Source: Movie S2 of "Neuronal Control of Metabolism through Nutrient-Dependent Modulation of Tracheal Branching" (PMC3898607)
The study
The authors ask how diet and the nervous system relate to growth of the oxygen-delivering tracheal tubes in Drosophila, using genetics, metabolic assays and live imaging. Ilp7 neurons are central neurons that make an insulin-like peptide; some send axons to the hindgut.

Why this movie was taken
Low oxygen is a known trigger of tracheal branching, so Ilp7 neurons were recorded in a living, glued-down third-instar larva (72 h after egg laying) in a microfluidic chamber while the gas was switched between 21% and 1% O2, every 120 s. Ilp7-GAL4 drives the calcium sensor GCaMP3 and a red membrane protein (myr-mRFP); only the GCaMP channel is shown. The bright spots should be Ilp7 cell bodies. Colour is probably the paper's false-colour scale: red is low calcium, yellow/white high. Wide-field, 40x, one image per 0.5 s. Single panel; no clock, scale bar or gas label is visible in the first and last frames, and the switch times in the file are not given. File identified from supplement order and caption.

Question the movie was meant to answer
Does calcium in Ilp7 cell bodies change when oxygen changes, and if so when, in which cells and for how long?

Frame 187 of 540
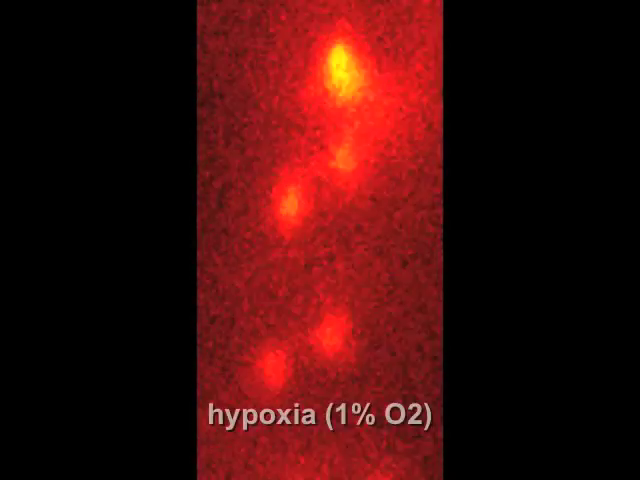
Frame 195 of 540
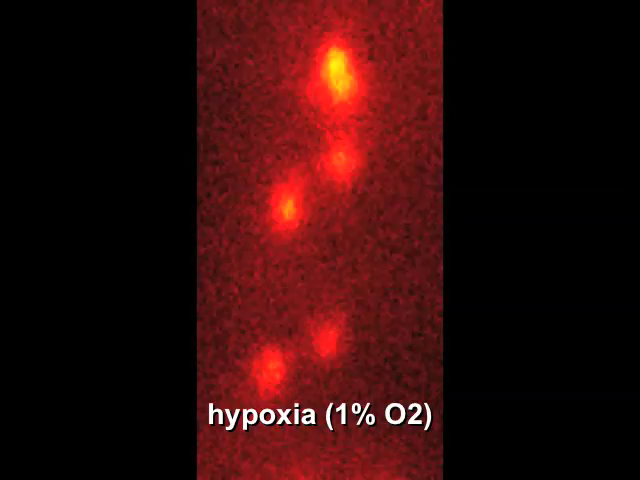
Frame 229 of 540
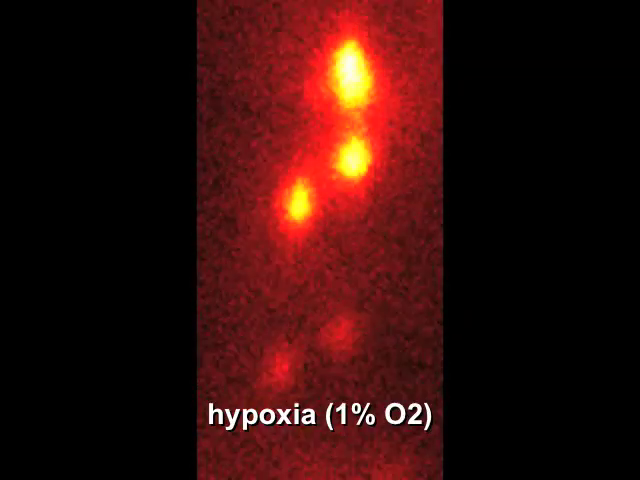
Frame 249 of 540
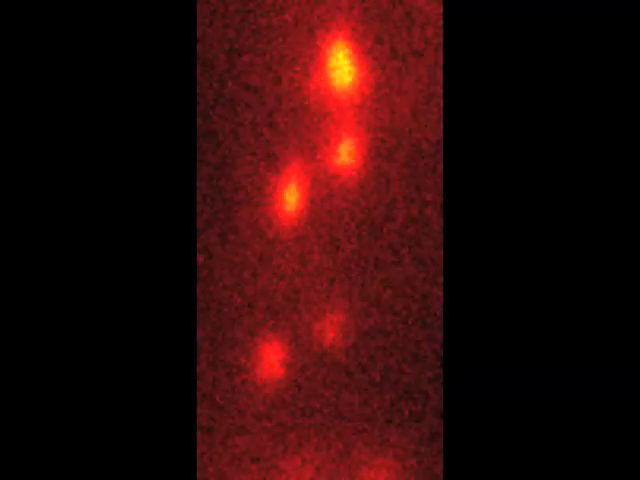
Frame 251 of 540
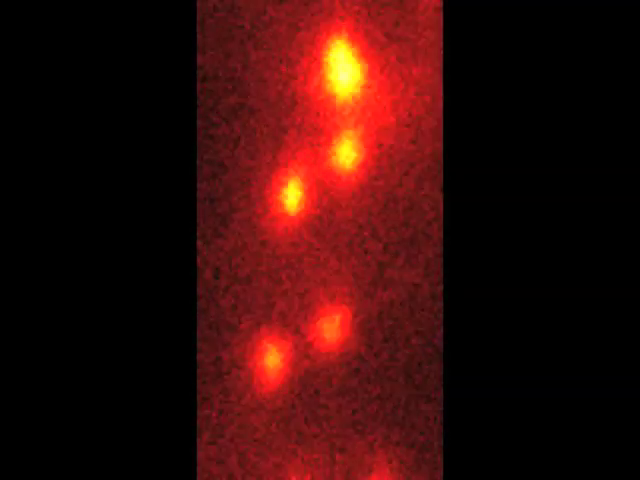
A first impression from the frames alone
Calcium and tissue background show hysteresis: neurons start late as the background falls and stop early as it recovers. Frames: the background dims within seconds of the 1% label (187 to 200), while the main response of the brightest cell and neighbour starts some 20 s later. On return to 21% O2, the cells are already falling at 369 with the background still dark, and they are low by 385 to 400 while the background continues to brighten. Inference: if the background is flavin autofluorescence tracking mitochondrial oxygen, Ilp7 activity does not simply follow bulk tissue oxygen. Sensing near the tracheae, a response to rising oxygen, or a slow recruitment step with a fast off-switch would each fit.

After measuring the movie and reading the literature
Airway-linked neurons do not react late to hypoxia
In one fly larva, all five recorded insulin-peptide neurons fired within seconds of the low-oxygen label, as the green glow of the surrounding tissue began to dim, and on return to air they fell silent while the glow was still slowly recovering.

Two limits come first. This is one larva and one oxygen cycle, and nothing in the movie measures oxygen, so whether the tissue glow reports it cannot be tested here.

The first reader proposed that Ilp7 neurons start late as the glow dims in 1% oxygen and stop early as it recovers. The dimming is real: in four of four areas the diffuse green signal falls by about a third and returns. It turns sharply near both gas labels, drifts slowly in hypoxia, and on return has a fast step and a tail of roughly 30 s.

The late start does not hold. Five of five cells begin to rise at about frame 186 and all pass their own pre-switch 99th percentile by frame 189. Before the switch no event involves even three cells. The burst lies between the first reader's stills. Background onset is fitted at 186-189 depending on area and correction, so the cells do not lag, though I cannot show that they lead. Against this reading, the burst subsides: at frame 205 the cells are near baseline with half the dimming made, and sustained activity comes about 26 s after the label. One switch cannot exclude a valve or chance event, and the yeast movie also has a synchronous jump at its stimulus. The paper's averages make this less likely: 65 cells rise within seconds, and six of six plotted single cells start within about 10 s.

The early stop is half right. Five of five cells leave their hypoxic level at frames 362-365, as the glow turns at 363. By frame 385 the cells are below baseline while the glow is 56% recovered. At equal background, all five cells are more active while it falls than while it recovers. A loop therefore exists, but it means prompt on and early off. Its simplest source is the slow tail of the glow combined with post-hypoxic silencing, which the paper reports. A slow drift also occurs in the yeast movie without an oxygen step, so the tail may be partly technical.

The authors subtract local background, so the glow is neither plotted nor discussed. Oxidised mitochondrial flavin, which dims in hypoxic mouse cortex, is a likely source, but this is analogy; acidification of diffuse GCaMP and offset changes remain open. What is left as new is small: an unreported, reversible dimming of diffuse green signal in one larva, timed against five neurons. A GCaMP-free larva under the same gas steps would settle its source, and an oxygen probe would settle whether the loop is neuronal.

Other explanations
1. Neuronal hysteresis against local oxygen (tracheal sensing, slow recruitment, fast off-switch, or response to rising oxygen). For: loop in 5 of 5 cells, below-baseline silence after hypoxia, two-stage ON. Against: no late start; background uncalibrated and drifting. 0.15; cannot be tested without an oxygen probe.
2. The frame-186 burst is a chance or valve/flow event and the true response is the late phase. For: it decays to near baseline; cells are spontaneously active; the yeast movie also has a synchronous jump with a background step at its stimulus; n is one switch. Against: 0 pre-switch events with 3 or more cells; the 65-cell mean rises within seconds; 6 of 6 plotted single-cell traces begin rising within about 10 s by eye, 2 of 6 as a transient that returns to baseline first. 0.15.
3. Light, focus or offset drift causes the slow tail. For: yeast movie drift; noise ratio change. Against as sole cause: sharp turns at both switches in 4 of 4 regions. Partial contribution likely.
4. Acidification of diffuse GCaMP: not excluded, untested.
5. GCaMP green-to-red conversion: irreversible while the glow fully returns; unlikely.

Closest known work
Nearest for the neurons: PMC3898607 (source, opened): prompt ON, immediate OFF and later silence already reported in 65 cells; background not reported. Nearest for the glow: PMC6125806 (opened): green flavoprotein fluorescence in mouse cortex falls at low inspired O2, and by about 35% with cyanide; vertebrate, no neuronal calcium. Left as new: only the unreported reversible dimming of the diffuse green signal in a fly larva and its timing against Ilp7 calcium, in one animal. PMC4575167 (opened): irreversible GCaMP3 conversion favoured by low oxygen. PMC8956269 (abstract passage): spinal neurons excited by hypoxia, silenced by hyperoxia. PMC6041325 (passages): Drosophila hypoxia-sensing neurons. PMC5759369 (passages): flavoprotein imaging, no oxygen steps. PMC10733979 (passages): NADH/FAD imaging reports hypoxia. PMC4277339 (passages): hypoxia and tracheae, only cites the source. 9 searches returned no calcium-versus-autofluorescence comparison in hypoxic larvae.

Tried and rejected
My first draft said there was no hysteresis; the matched-background test went against that, so the claim is now limited to 'no late start'. Per-frame autoscaling rejected: background and cells correlate positively on fast scales in hypoxia (0.55-0.71). Drift of a few pixels and duplicate frames do not explain the dimming. Scatter correction 0 to 0.016 changes the early background values but not the order of events. A period-3 pattern (7.3/7.5/8.1) fits resampling from 2 Hz but is weak evidence.

